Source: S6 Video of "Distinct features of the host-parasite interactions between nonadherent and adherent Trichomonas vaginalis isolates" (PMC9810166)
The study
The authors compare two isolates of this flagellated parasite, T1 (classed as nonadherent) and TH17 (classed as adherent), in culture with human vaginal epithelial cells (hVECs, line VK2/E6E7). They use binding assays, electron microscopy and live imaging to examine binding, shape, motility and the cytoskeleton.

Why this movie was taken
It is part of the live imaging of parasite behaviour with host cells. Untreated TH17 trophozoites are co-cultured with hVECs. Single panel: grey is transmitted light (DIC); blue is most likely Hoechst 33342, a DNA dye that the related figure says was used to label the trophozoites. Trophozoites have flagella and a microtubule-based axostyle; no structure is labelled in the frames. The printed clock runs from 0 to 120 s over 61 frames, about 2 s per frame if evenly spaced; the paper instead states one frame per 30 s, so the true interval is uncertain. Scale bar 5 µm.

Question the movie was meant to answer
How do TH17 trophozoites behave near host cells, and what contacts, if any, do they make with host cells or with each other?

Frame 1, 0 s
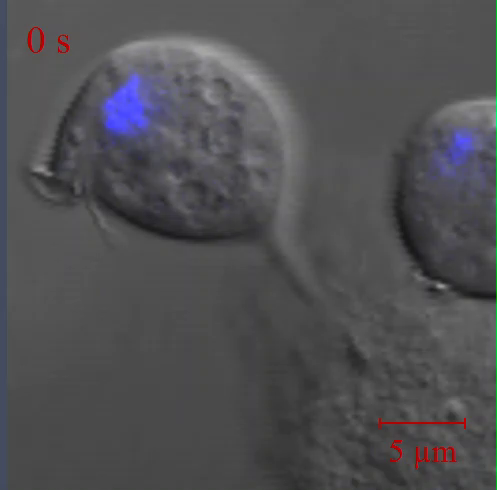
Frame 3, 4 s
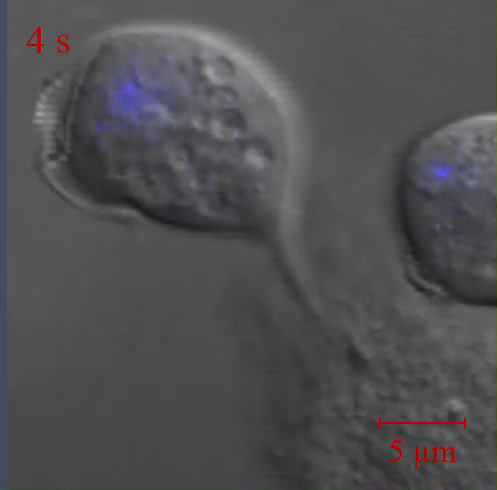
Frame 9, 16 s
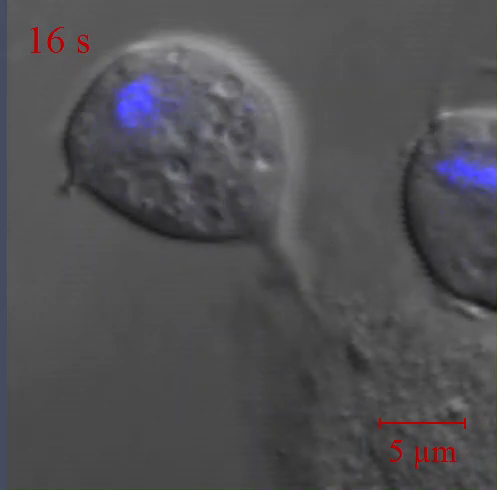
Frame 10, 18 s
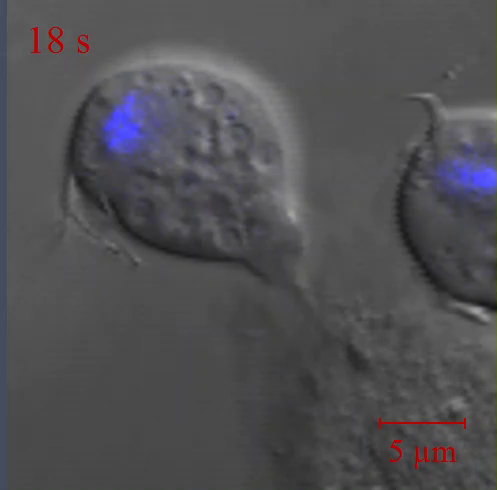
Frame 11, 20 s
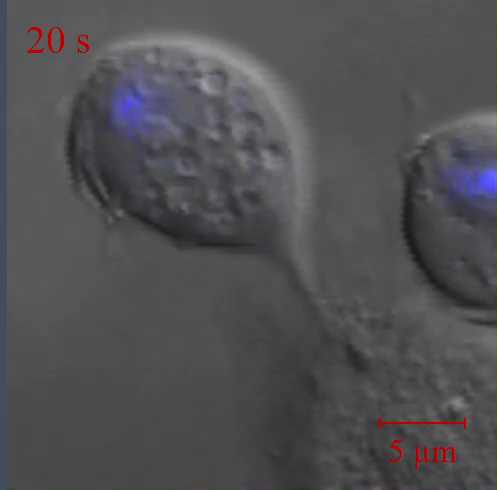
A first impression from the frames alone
Flagellate TH17 cell stays moored to the host by a compliant rear extension without spreading. Seen in frames: the extension, roughly 1 µm thick, reaches the same part of the host margin throughout, while its narrow part shortens to 2-3 µm (18 s) and lengthens to about 6-7 µm (52 s), and the body stays rounded with moving flagella. Established knowledge: adherent isolates are usually described as flattening into an amoeboid form after contact. Inference: rear mooring could be an early, reversible or alternative mode of host contact, with the link absorbing flagellar pull that would otherwise detach the cell. The membrane junction itself is not resolved.

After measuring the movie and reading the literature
Parasite stays anchored to host by its tail
One rounded, flagellated Trichomonas cell stays apparently held by its tail-like rear end at one spot on a human cell for the whole clip while swellings come and go along the tail; the source paper already shows this same cell and calls it a lasting anchor with a bulging and shrinking axostyle.

What could not be shown comes first. This is one cell in one movie, in a single unlabelled plane, so a membrane bond to the host, a tubulin core in this extension, load-bearing and reversibility are untested. A coupling test found no host-feature motion following the body (r=-0.03, slope -0.002), although an injected coupling of 0.1 was recovered. That fits a slack link, a stiff host or no bond, and cannot choose between them.

Trichomonas vaginalis has flagella at the front and a microtubule rod, the axostyle, projecting at the rear. Here a rounded TH17 cell has a rear extension running to the edge of a human vaginal epithelial cell. It runs to the same place in 61 of 61 frames, though blurred when a third parasite crosses. The host feature beside its end stays within 0.26 µm during frames 1-54. The body does not flatten: area 176±5 µm2, axis ratio 0.88.

The length change is only partly upheld. At 18 s the rear of the parasite swells into the base of the extension, so the narrow part looks short. The body is also nearest the host then, 15.24 µm, about 1.2 µm less than usual. Across four swelling episodes picked by eye the body is 0.42 µm closer on average (p=0.02), in three of four. Part of this could be swelling counted as body. Swelling and some true shortening may therefore both occur. My automatic neck trace failed its check frame, so the reader's lengths are not verified.

None of five other movies sampled shows an equal anchor, but two of them contain no host cells and one is crowded. Without hosts, TH17 strands also stick to debris or another cell, and a T1 cell has a narrow projection, so the extension does not need a host.

The paper already reports the finding. Fig 5B is this same cell with the axostyle labelled; the text describes anchoring with contiguous bulging and shrinking, before amoeboid transformation, as a possible transition step. Fig 10 draws the same sequence. Electron microscopy and a tubulin inhibitor that lowers binding by 40% support it. S1 Fig shows binding counts, not anchoring. The figure's 180 and 240 s panels look like movie clock 90 and 120 s, so duration is unsettled.

Nothing here is new as behaviour. The compliant-spring mechanism remains the first reader's inference, neither shown nor excluded.

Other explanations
1. Real shortening of the link as well as swelling: about 35% that it contributes materially. For: body closer in 3 of 4 swelling episodes (mean -0.42 µm, p=0.02), frame 10 the closest, neck-distance r about 0.4. Against: by-eye frame choice and centroid bias; neck trace unreliable.
2. Compliant spring absorbing flagellar pull: about 10%. For: no body motion passes to the host feature. Against: no force measured; other causes give the same null.
3. Actin-based uroid, pseudopod or membrane tether without axostyle: about 10%. For: bends and swells; no tubulin label here. Against: rear position, Fig 5B label, TPI result.
4. Stuck to debris or glass, or passing over the host without contact: about 10%. For: single plane, S5 strands on debris, no coupling. Against: constant end at the granular host margin.
5. Host filopodium or retraction fibre: about 5%. Against: extension tapers from the parasite rear.
6. Drift or focus artefact: under 5%; host feature moves at most 0.26 µm.
Rival 1 is compatible with the best explanation; the figures do not sum to one.

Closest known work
Nearest, opened: PMC9810166 (source): same cell, anchor, bulging and shrinking and early-stage proposal. Left as new: only numbers for one cell (site stability, body stand-off, a null coupling test), not a new behaviour.
PMC10434240 (opened, passages): same T1/TH17 system; amoeboid change within 10 min and actin-based adhesion; word search returned no axostyle-anchoring passage.
PMC10747464 (opened, passages): SEM of attachment and monolayers on inert surfaces, filopodia and cytonemes; no host anchor found in the passages.
PMC9222396 (opened, passages): tubulin in axostyle, actin filopodia, nanotube-like links between parasites; not a host anchor.
PMC10270686 (search abstract only): cytonemes between parasites.

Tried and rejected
First texture segmentation took in the clock, flagella and host in some frames; replaced in a check. Sequential tracking of host landmarks had rounding drift, contradicted template matching, and its coupling value (r=-0.15) was discarded; repeated with a fixed sub-pixel template and injected controls. Row-wise ridge tracking lost the extension in several frames. Automatic neck length failed its frame-10 check and depends on threshold. Contrast metric found only 2 of 4 swellings. Drift estimate in a check included the static scale bar and is not used. No identical consecutive frames. My earlier claim that local bulging explains most of the length change is withdrawn: a check shows some approach of the body in the same frames.

